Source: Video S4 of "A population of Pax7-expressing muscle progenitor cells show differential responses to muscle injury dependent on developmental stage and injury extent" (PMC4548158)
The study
The authors make small or extensive mechanical injuries in a single myotome (muscle segment) of living, anaesthetised zebrafish larvae of different ages, and examine muscle repair and the behaviour of cells expressing pax7a, a muscle progenitor gene.

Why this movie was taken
It follows GFP+ cells after a small injury at 4 days post-fertilization; a companion movie shows an older larva. The wound was made with a sharpened tungsten wire, aimed at the centre of the 12th ventral myotome; no mark shows it in the frames seen. The larva carries pax7a:eGFP (shown in grey), which reports pax7a-expressing cells; skin pigment cells called xanthophores can also express it, and the line carries pigment mutations that reduce them. Single panel, confocal Z-projection from skin to neural tube (1 µm steps), x40 objective. Left is anterior, top is dorsal. Capture began 30 min after injury, one stack every 30 min; printed clock 0.5 to 14.0 h. Drift was corrected by software, so image borders may shift. No scale bar.

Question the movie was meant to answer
Do GFP+ cells change shape, position or number after a small muscle injury, and if so when and where?

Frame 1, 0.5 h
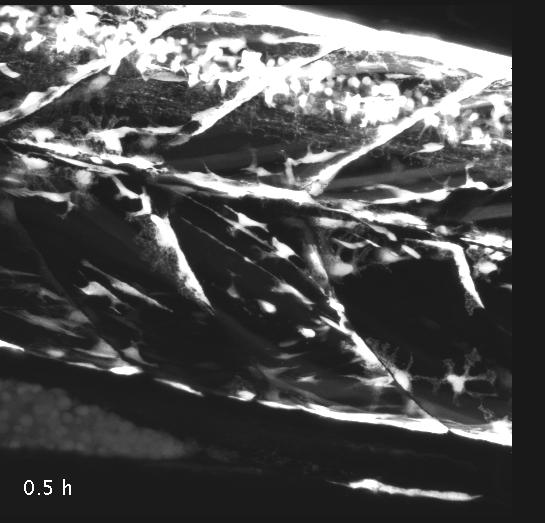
The trunk muscle is built as repeated myotomes, blocks of long fibres anchored at each end to connective-tissue myosepta. In zebrafish larvae, pax7-expressing progenitors lie mainly along these septa and at the myotome edges. After fibre damage they can move in, divide and fuse into new or repaired fibres. The experiment asks whether a small wound in one ventral myotome mobilises these cells.

Half an hour after injury, most of the reporter signal still follows this architecture: GFP+ cells line the oblique vertical myosepta, the horizontal myoseptum and the dorsal and ventral margins. The dense rounded cells dorsally are probably pax7a-expressing neural tube cells captured in the deep projection. Branched, star-shaped cells, such as the one near the posterior ventral margin, are probably xanthophores, so GFP alone does not identify a muscle progenitor.

The central ventral myotome holds several slender cells aligned with the fibre axis and two compact, rounded ones, whereas the next posterior myotome is nearly empty inside. This may be the wounded segment, but resident progenitors could look the same, and one frame cannot show recruitment. Faint bands along the fibre axis probably are fibres carrying weak GFP, perhaps inherited from progenitors.

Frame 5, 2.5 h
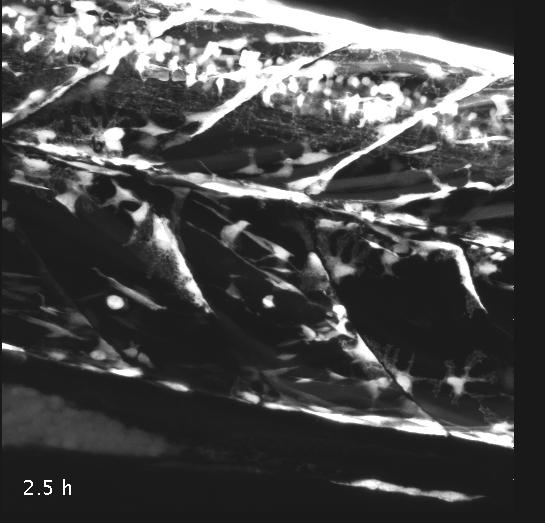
GFP+ cells are changing shape over tens of minutes, but there is no clear massing in the central ventral myotome. One of its two compact cells spreads into an irregular form beside the posterior myoseptum, where a slender neighbour gives way to a compact, branched cluster. A spindle-shaped cell nearer the horizontal myoseptum broadens. Such remodelling suggests cytoskeletal rearrangement and probing of the surroundings. Injury cues could drive it, but so could normal patrolling.

Some cells are probably cycling. In the next anterior ventral myotome, a spread cell has become a bright sphere beside its slender neighbour, and another cell near the posterior ventral edge rounds briefly by 2.0 h, then is no longer round; both fit mitotic rounding, though dying cells also round up. Dorsally, an elongated cell compacts by 2.0 h and is replaced by two adjacent cells, probably daughters. Because this lies outside the targeted ventral muscle, some proliferation is likely ordinary larval growth, not a wound response.

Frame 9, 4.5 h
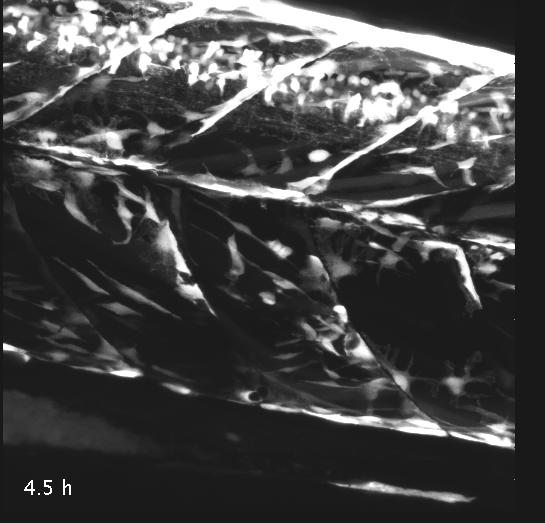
Progenitor-like cells are dividing and spreading along the fibres, but the activity is not confined to the suspected wound. In the next anterior ventral myotome, the bright sphere gives way by 3.0 h to what look like two cells. By 4.5 h three spindles lie where there had been one sphere and its slender neighbour, which favours mitosis over death for that cell. Rounding recurs by 4.5 h: a spread cell above the horizontal myoseptum becomes a smooth oval, and a spindle in the central ventral myotome condenses into a two-lobed body, perhaps a division in progress.

Cells are also moving. Dorsally, outside the targeted ventral muscle, a cell on a strand just above the horizontal myoseptum shifts its body in among the fibres and by 4.5 h trails only a thin tail back to the strand, while its neighbour stands across the fibre axis. This fits detachment and migration, perhaps as part of growth. Below the horizontal myoseptum anteriorly, irregular cells lengthen into the muscle. In the central ventral myotome, the cluster by the posterior myoseptum gains slender profiles, so local accumulation may be starting.

The star-shaped cells near the ventral margin barely move, fitting xanthophores. A branched cell under the posterior horizontal myoseptum, however, begins to send a thin curved process into the nearly empty next posterior myotome.

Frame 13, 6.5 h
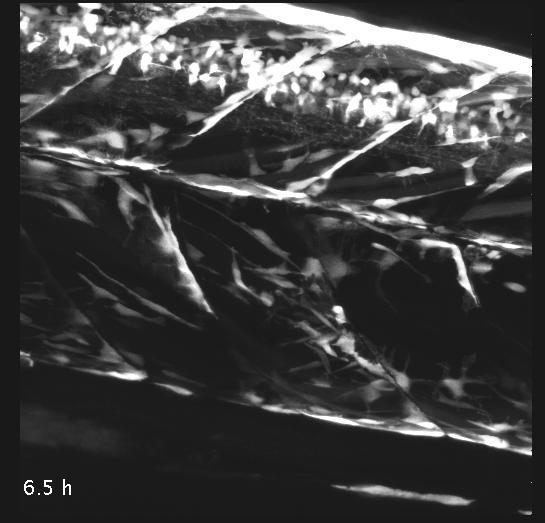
The central ventral myotome is now the most active part of the ventral muscle, as its GFP+ cells elongate, overlap and fill the space in front of its posterior septum. The area they cover in the middle of this myotome rises from about 6% at 4.5 h to about 11% at 6.5 h, while the next anterior myotome stays near 7%. The two-lobed body there disperses, and a cell standing across the fibres sends a process to the remaining compact cell by 6.0 h. On the posterior septum, a bright cell swells into a smooth lemon shape at 6.0 h and gives way by 6.5 h to a rounded piece and a strip along the septum, possibly a division. Local division, migration from the septum and simple spreading could all enlarge the covered area. This strengthens the case for a wound response, although the cells crowd too closely to count.

Division also continues elsewhere. The smooth oval above the horizontal myoseptum gives way to two adjacent cells by 5.0 h, which then lengthen. Another cell rounds at the posterior horizontal myoseptum at 5.5 h and is no longer round by 6.0 h, so background growth probably persists. The migrating dorsal cell has left its strand by 5.0 h and lies along the fibres.

Anteriorly, a hooked process below the horizontal myoseptum has retracted, so some earlier apparent migration was probably reversible probing. The next posterior myotome still gains no cell bodies, but the curved process and a straight one from a slender neighbour grow into it.

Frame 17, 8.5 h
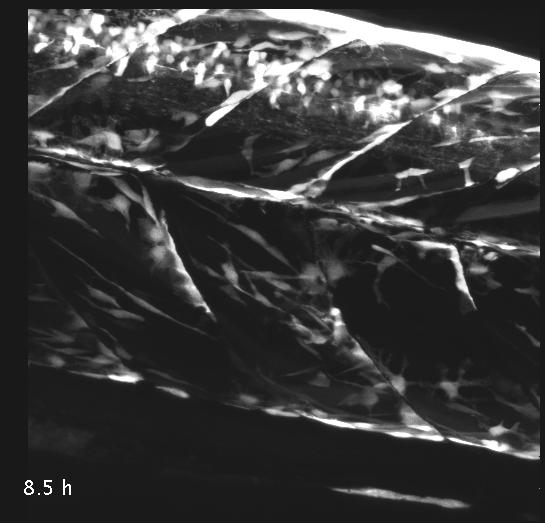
GFP+ cells at the myosepta are entering what look like new divisions, so cycling now involves the edge-lining population as well as cells among the fibres. On the anterior septum of the suspected wounded myotome, a cell bulges into a bright oval by 8.0 h, then gives way to two dimmer rounded bodies by 8.5 h, probably daughters. This could add progenitors near the wound. A long cell on the posterior dorsal septum also rounds by 8.0 h and stays compact, while another farther anterior has drawn in to a blunt, bright end by 8.5 h. Both may be preparing to divide, but their dorsal location again favours a growth contribution.

Within the central ventral myotome, the remaining compact cell stretches along the fibres from 7.0 h, and slender cells keep changing shape near the posterior septum. The covered area levels off, so there is no clear further crowding. In the next posterior myotome, the curved process from the branched cell reaches about a third of the way across by 7.5 to 8.0 h and starts to shorten by 8.5 h, which suggests a cell probing the empty muscle without moving its body in.

Dorsally, the cell that left the strand above the horizontal myoseptum extends two short processes across the fibre axis, probably probing. Posterior neural tube signal drops abruptly by 7.0 h, more likely a change in captured depth than cell loss.

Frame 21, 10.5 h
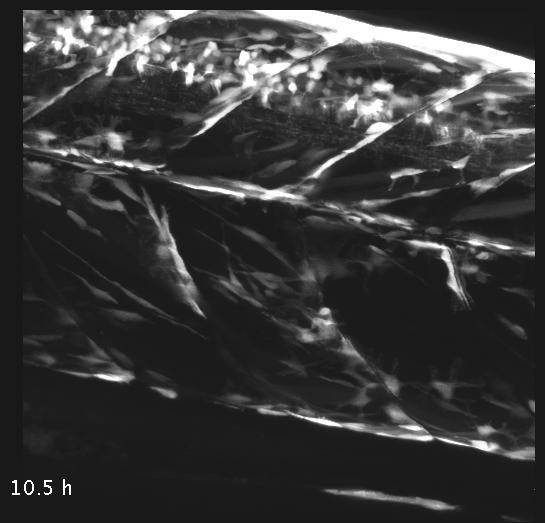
Progenitor-like cells are still cycling and then re-extending along the muscle architecture. In the myotome anterior to the suspected wound, a spindle gives way to a bright oval by 9.5 h and two smaller bodies by 10.0 h, which lie apart and longer by 10.5 h, a sequence that fits mitosis and daughter separation. The paired bodies on the wound-side anterior septum flatten along it, probably as daughters re-adhere.

Dorsally, the blunt septal cell tapers again by 9.0 h and parallel strands follow, so its division is plausible but unresolved. The posterior rounded cell lengthens by 9.0 h and by 9.5 to 10.0 h two bodies lie end to end in its place, probably daughters. A new bulge on the intervening septum at 10.5 h may be another cell rounding up.

In the central ventral myotome, a compact cluster persists at the posterior septum among slender cells, without clear further accumulation. In the next posterior myotome, the curved process is drawn back and scarcely visible at 10.5 h, so that probing looks reversible, whereas the straight process of its slender neighbour remains. Signal has dimmed gradually in all the muscle, as bleaching would produce, and does not by itself show fusion or cell loss.

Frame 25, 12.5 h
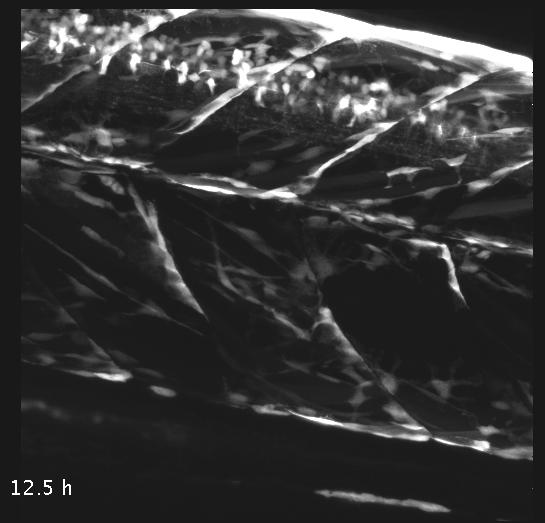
Progenitor-like cells are still dividing around the suspected wounded myotome, while those inside it are mainly lengthening. In the myotome just anterior, an elongated cell below the horizontal myoseptum shortens into an oval by 12.0 h and splits into adjoining bodies by 12.5 h. This fits mitotic rounding followed by division within about an hour. On the septum between these two myotomes, a bright compact cell at 11.0 h gives way to two rounded bodies by 11.5 h, which flatten along the septum afterwards. This probable second division there suggests that the edge population continues to cycle.

In the central ventral myotome, the rounded cell capping the posterior cluster loses its round outline after 11.0 h. By 12.5 h the cluster is drawn out along the septum and arches over a dim, rounded, roughly cell-sized space, with a slender strand along the fibre axis ending at the arch. The GFP+ cells may be wrapping an unlabelled neighbour, such as a leukocyte or a fibre remnant, but nothing here identifies it. They may also be re-adhering or starting to differentiate; no fusion is visible.

The dorsal septal bulge flattens by 11.5 h without resolvable daughters, so its division remains unproven.

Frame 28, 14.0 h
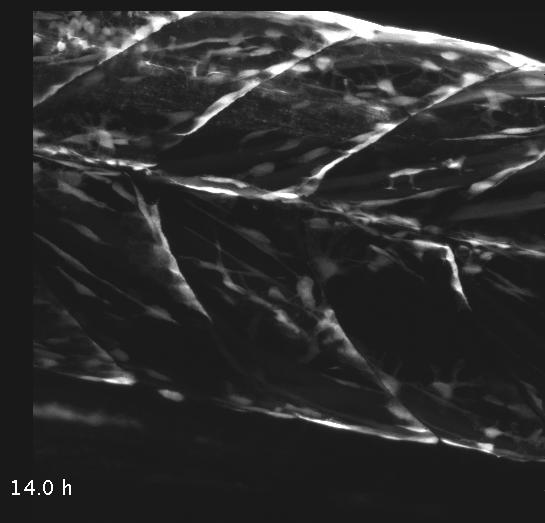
Progenitor-like cells in the suspected wounded myotome are remodelling again at its posterior septum, so its late lengthening was not a settled end state. A dim, spread cell body beside the septum condenses into an oval by 13.5 h, and a loose body just anterior to it becomes compact by 14.0 h. The strand that had reached the septal cluster draws back from it and breaks into shorter, lumpy bodies by 14.0 h, while the cluster still arches over its dim space. Rounding before division or local contraction could explain this, but no daughters are resolved, and fusion into new fibres is not shown.

Outside it, the probable daughters below the anterior horizontal myoseptum have elongated. Dorsally, one cell retracts its cross-fibre process by 14.0 h, whereas its neighbour's two processes remain, which suggests stable contacts rather than the brief probing I proposed.

Most neural tube signal and some ventral cells vanish together at 14.0 h, so the deepest planes were probably lost and counts are unreliable; part of the strand may be lost the same way. Overall, local accumulation supports a wound response, but widespread division indicates background growth too.

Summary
Progenitors marked by pax7a:eGFP line the myosepta and myotome edges. From there they can enter the muscle, divide and, as other work shows, fuse into fibres (PMC4920144). In this movie they were active throughout. By 2.5 h, cells within and beside the central ventral myotome, the suspected wound site, were changing shape. Rounding followed by paired bodies, which fits mitosis, appeared in the next anterior myotome (2.5 to 4.5 h, 9.5 to 10.5 h, 12.0 to 12.5 h), above the horizontal myoseptum (4.5 to 5.0 h), on the anterior septum of the suspected myotome (8.0 to 8.5 h, 11.0 to 11.5 h) and on the posterior dorsal septum (8.0 to 10.0 h). Probable daughters then lengthened along fibres or flattened on the septum. Inside the suspected myotome, rounding at 4.5 h and on its posterior septum at 6.0 h gave no clearly resolved daughters.

Between 4.5 and 6.5 h, GFP+ cells came to cover more of the middle of the central myotome (about 6% to 11% of its area), while the next anterior myotome stayed near 7%. They remained clustered at the posterior septum, lengthened by 12.5 h and became more compact by 14.0 h. No fusion or new fibre was visible.

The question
Partly answered. GFP+ cells do change shape and position. The clearest change is in the middle and posterior part of the central ventral myotome: a few slender or compact cells at 0.5 h, a branched septal cluster at 2.5 h, overlapping cells by 6.5 h, little further gain after 7.5 h, and a persistent group to 14.0 h. This timing fits injured 7-day larvae, in which progenitors extend processes from 1 h, leave the septum from 6 h and have largely finished migrating by 15 h (PMC10508982). The larger covered area and probable divisions suggest that numbers rise, but spreading also adds area, and overlap, bleaching and lost deep planes at 14.0 h prevent reliable counts. Migration from the septum and local division cannot be separated.

The wound site is inferred. A companion 7-day wounded larva supports it, with isolated compact cells around a fibre-poor gap in the central ventral myotome of the field. Companion uninjured larvae at 3 and 5 days show the same rounding, pairing and flattening, so division alone is not evidence of a wound response; there is no uninjured 4-day match. The movie supports a local injury response without proving it.

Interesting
1. Septal cells round up, and their probable daughters flatten back onto the same septum (8.0 to 10.5 h, again from 11.0 h). The septum may act as a niche that retains daughters. The uninjured companion larvae also show septal divisions, so this is probably ordinary behaviour. Confidence in division is moderate to high, in retention low. Nuclear and membrane markers with single-cell tracking, then disruption of septal adhesion, would test it.

2. The next posterior ventral myotome gains no cell bodies in 14 h, yet a branched cell sends a curved process about a third of the way across it between 4.5 and 8.0 h and withdraws it by about 10.5 to 11 h. The cell may be probing for cues, or may be a pigment cell. That segment may simply hold few progenitors, or could even be the wounded one. Confidence in the extension and withdrawal is high, in the cause low. A fibre-membrane label, a marked wound and a xanthophore marker would distinguish these.

3. A dorsal GFP+ cell leaves a strand above the horizontal myoseptum by 5.0 h, lies along the fibres, and keeps two short cross-fibre processes from 8.5 to 14.0 h. It may be a migrating progenitor making lasting contacts with fibres or nerves, though a pigment cell is possible. Movement and persistence are fairly certain, function a guess. Fibre, nerve and xanthophore markers would identify the cell and its partners, and laser cutting of the processes would test their role.

4. GFP+ septal cells repeatedly bend around dark, rounded, roughly cell-sized spaces (posterior septum from 3.0 h, anterior septum at 4.5 and 6.0 h, an arch at 12.5 h). These may be unlabelled cells such as leukocytes, or fibre remnants; similar spaces in uninjured larvae mean they need not be wound-specific. Confidence in the spaces is high, in their identity low. A macrophage or membrane marker would tell.

